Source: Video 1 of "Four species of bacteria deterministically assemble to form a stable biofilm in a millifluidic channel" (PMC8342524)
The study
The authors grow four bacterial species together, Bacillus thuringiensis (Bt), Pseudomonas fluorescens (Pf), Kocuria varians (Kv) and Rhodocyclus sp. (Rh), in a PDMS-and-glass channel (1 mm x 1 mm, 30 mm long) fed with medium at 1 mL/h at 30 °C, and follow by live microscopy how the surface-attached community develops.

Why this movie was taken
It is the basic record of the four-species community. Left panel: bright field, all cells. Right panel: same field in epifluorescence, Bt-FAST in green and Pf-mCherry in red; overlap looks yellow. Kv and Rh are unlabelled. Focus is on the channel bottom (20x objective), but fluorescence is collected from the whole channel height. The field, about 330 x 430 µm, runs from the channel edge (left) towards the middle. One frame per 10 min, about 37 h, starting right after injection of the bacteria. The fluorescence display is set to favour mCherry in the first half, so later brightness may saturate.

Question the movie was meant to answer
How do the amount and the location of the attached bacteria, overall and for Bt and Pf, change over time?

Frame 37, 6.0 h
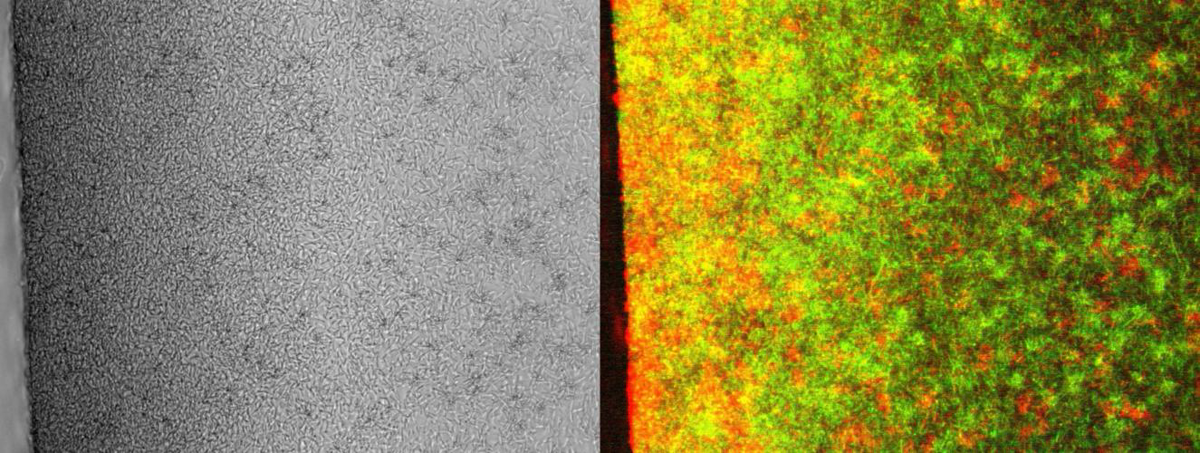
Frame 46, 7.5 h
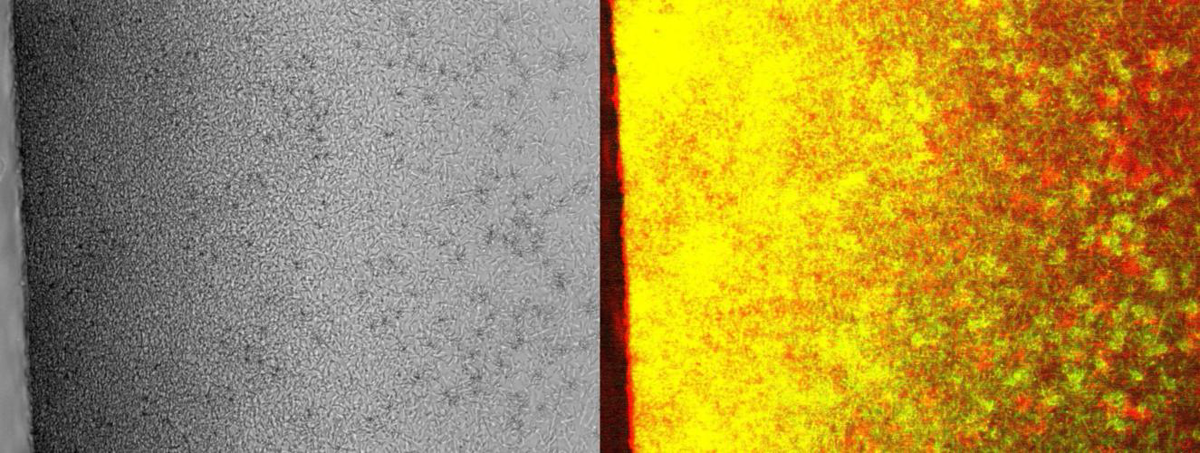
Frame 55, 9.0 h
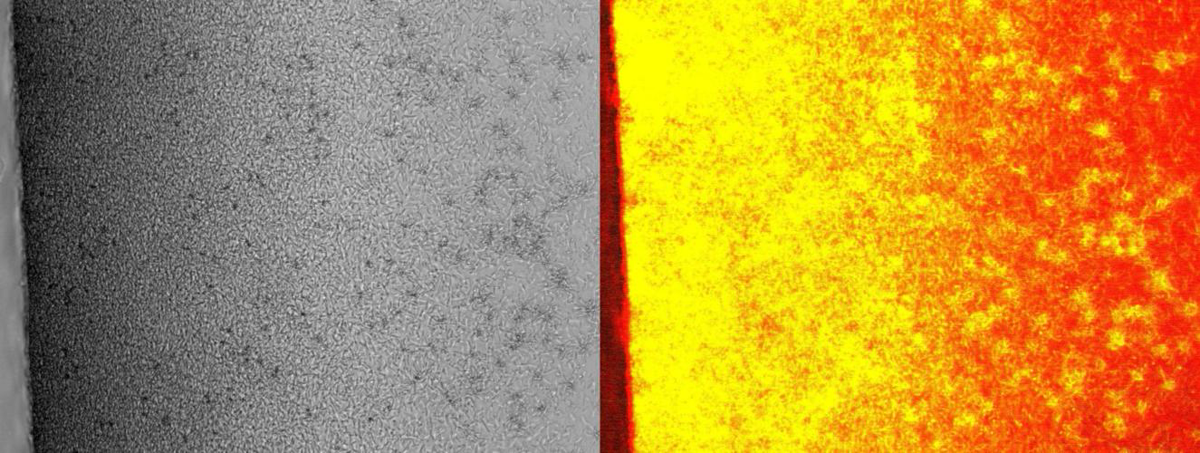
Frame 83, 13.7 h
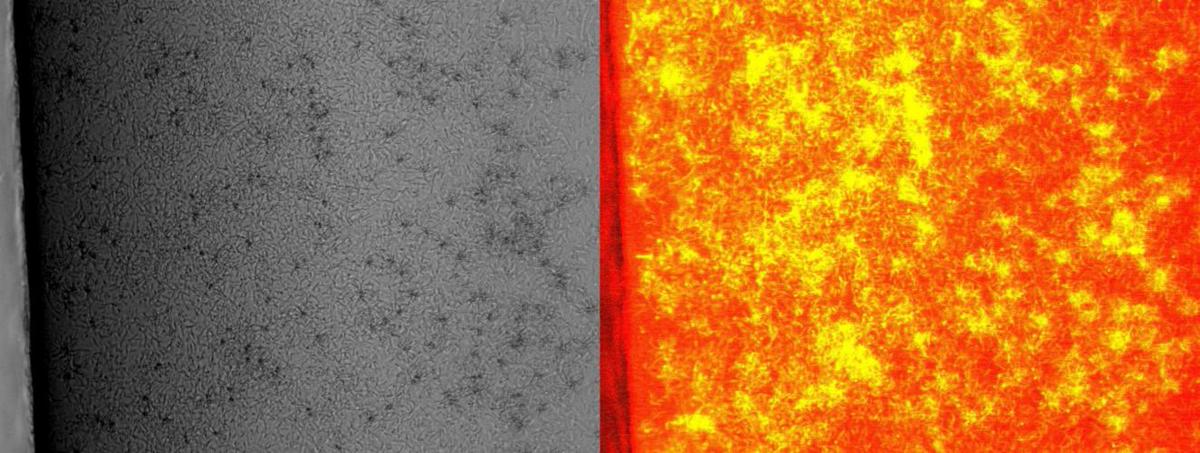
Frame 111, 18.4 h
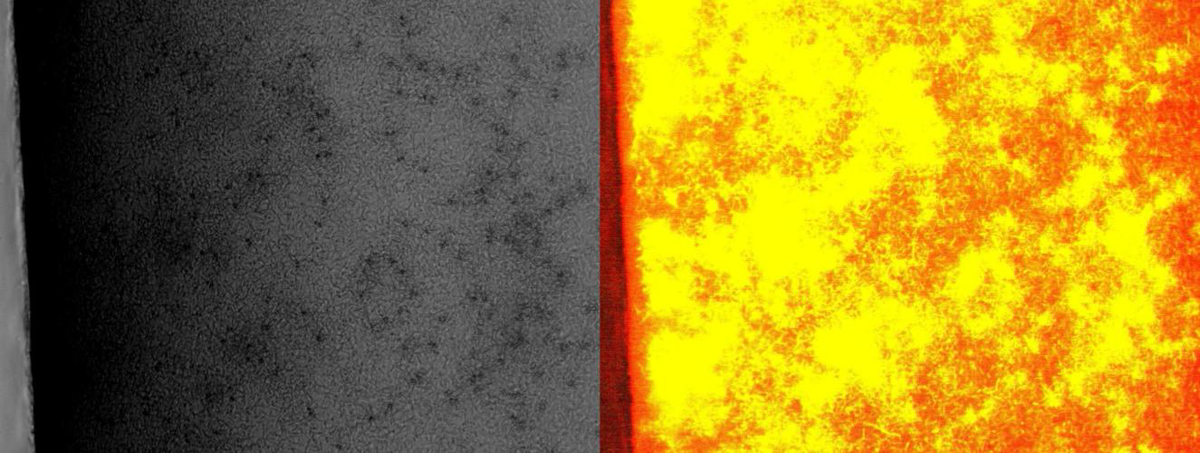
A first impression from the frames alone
Bt drops by more than half beside the wall while Pf is at its plateau, then regrows. Seen: the continuous Bt zone at 9 h breaks up by 11.6-13.7 h, and bright field loosens at the same time, so this is not only a label effect. From about 16 h Bt patches expand and merge. A decline and rebound under constant medium supply is unexpected for simple growth, and the notes report no such drop in Bt alone at this age, though that film matures later. Inference: a community-driven change of state such as oxygen depletion, competition with Pf, triggered dispersal or lysis, followed by adaptation.

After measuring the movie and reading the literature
Bt's mid-course drop is the paper's own oscillation
In this mixed bacterial film the Bacillus signal near the channel wall really does fall by about half between 9 and 13.5 hours and then recovers, but the authors already plot this dip and attribute it to oxygen being used up, mainly by Pseudomonas.

The cause of this dip cannot be tested from the movies: there is no oxygen, viability or effluent measurement. What can be tested is whether it is real and whether it is new.

It is real as a signal. The supplied movie is stretched for early hours, so I used Video 2, the same field without green saturation. Bacillus thuringiensis (Bt) fell in 9 of 9 strips across the field, but by more than half in only the 2 nearest the wall (58% and 54%, from about 9 to 13.5 h). Beside the wall it was nearly back by 18 h and far above the first peak by 24 h.

Two measurements narrow the claim. Rods in focus on the glass thinned by only about 5-14% where the fluorescence fell 34-58%, and fine detail in the green image did not fall. Most of the lost light is therefore diffuse: stacked, moving or out-of-focus cells, or dimmer ones. Total optical density kept rising. The paper's confocal curve does show a smaller Bt dip on the bottom surface, so some cell loss is likely.

The companion statement is wrong. Pseudomonas fluorescens (Pf) is not on a plateau; its red signal is clipped. Unsaturated, it is still rising when Bt begins to fall, peaks at 11-13 h and dips in its turn.

Video 4, the one other four-species movie opened, shows Bt falling 48%; Bt alone, in Video 5, does not drop early.

The result is already published. Fig. 3 plots both dips in three experiments, Table 1 dates them, and Fig. 6c shows the wall/centre ratio rising and falling back. Bt-GFP dips too. Of eight mixtures containing Bt, both that include Pf and Kocuria (Kv) dip and the six others show no early dip by eye. The authors infer a response to oxygen depletion, mainly by Pf. I consider that the likeliest trigger, at about 55%; it leaves unexplained why loss is greatest at the oxygen-permeable wall. Lysis, displacement and dimmer cells remain open.

One small addition was tried. Near the wall, Bt close to Kv-like spots lost 32-34% against 42-45% far away, in 4 of 4 spot maps. In the inner field the effect was absent in 4 of 4, and absolute wall losses were nearly equal near and far. Loss of a uniform diffuse layer explains this without any protection by Kv, so I give it 10%. The finding is ordinary for this system and in the source paper.

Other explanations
1) Display artefact: rejected for Bt (unsaturated green); accepted for the Pf 'plateau'.
2) Lower brightness per cell (fluorogen shortage, bleaching, focus): about 15% as the main cause. For: rod coverage fell much less than FAST, and FAST needs supplied fluorogen. Against: in the inner field Bt near Kv spots did not fall (it rose 3.5-5%) at the same times, and GFP, which needs no fluorogen, also dips.
3) Absorption of green light by other biomass: about 5-10%. For: wall optical density doubles during the fall. Against: green later rises several-fold while optical density rises further.
4) Lysis or displacement by Pf without oxygen: about 20%. For: dips only with Pf present. Against: Bt-Pf and Bt-Pf-Rh show slow growth, not a dip. No viability data.
5) Mechanical sloughing: about 10%. Against: smooth over 4-5 h here, consistent across three experiments in Fig. 3a. Loosening could still be the final step.

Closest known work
PMC8342524 (source, opened; nearest): same movie, same dip, replicates, second reporter and mixtures. What is left over is only a comparison of Bt loss near and far from Kv spots.
PMC6037777 (passages opened): same type of setup, E. coli; GFP and mCherry fall behind biomass when oxygen runs short, FAST does not. Supports FAST over GFP; means the Pf-mCherry dip could be partly a maturation effect. No multispecies dip in the passages read.
PMC5389662 (passages opened): E. coli in the same kind of channel; measured oxygen and found that flow affects growth by controlling oxygen availability, with PDMS walls as a source. No multispecies dip in the passages read.
PMC8459498, PMC5741744 (abstract openings only): Pseudomonas biofilms disperse under low oxygen or starvation; different species.
PMC11024912 (abstract opening only): Kocuria salsicia raises partner numbers in dairy biofilms.

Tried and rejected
Display 1 was dropped for amounts (saturated). Total bright-field darkness cannot test Bt loss because it sums all species over the whole height. The flat-area texture measure was at its floor near the wall. The inner-field Kv protection suggested in a check did not survive a null that keeps each spot's distance from the wall. The search for Video 4 inside Video 1 found no match, but only three scales were tried. Frame-to-frame Bt correlation near the wall rose from about 0.15-0.4 at 9 h to 0.5-0.7 at 13.7 h; less haze could do this as well as lower mobility. The first script failed on an import.

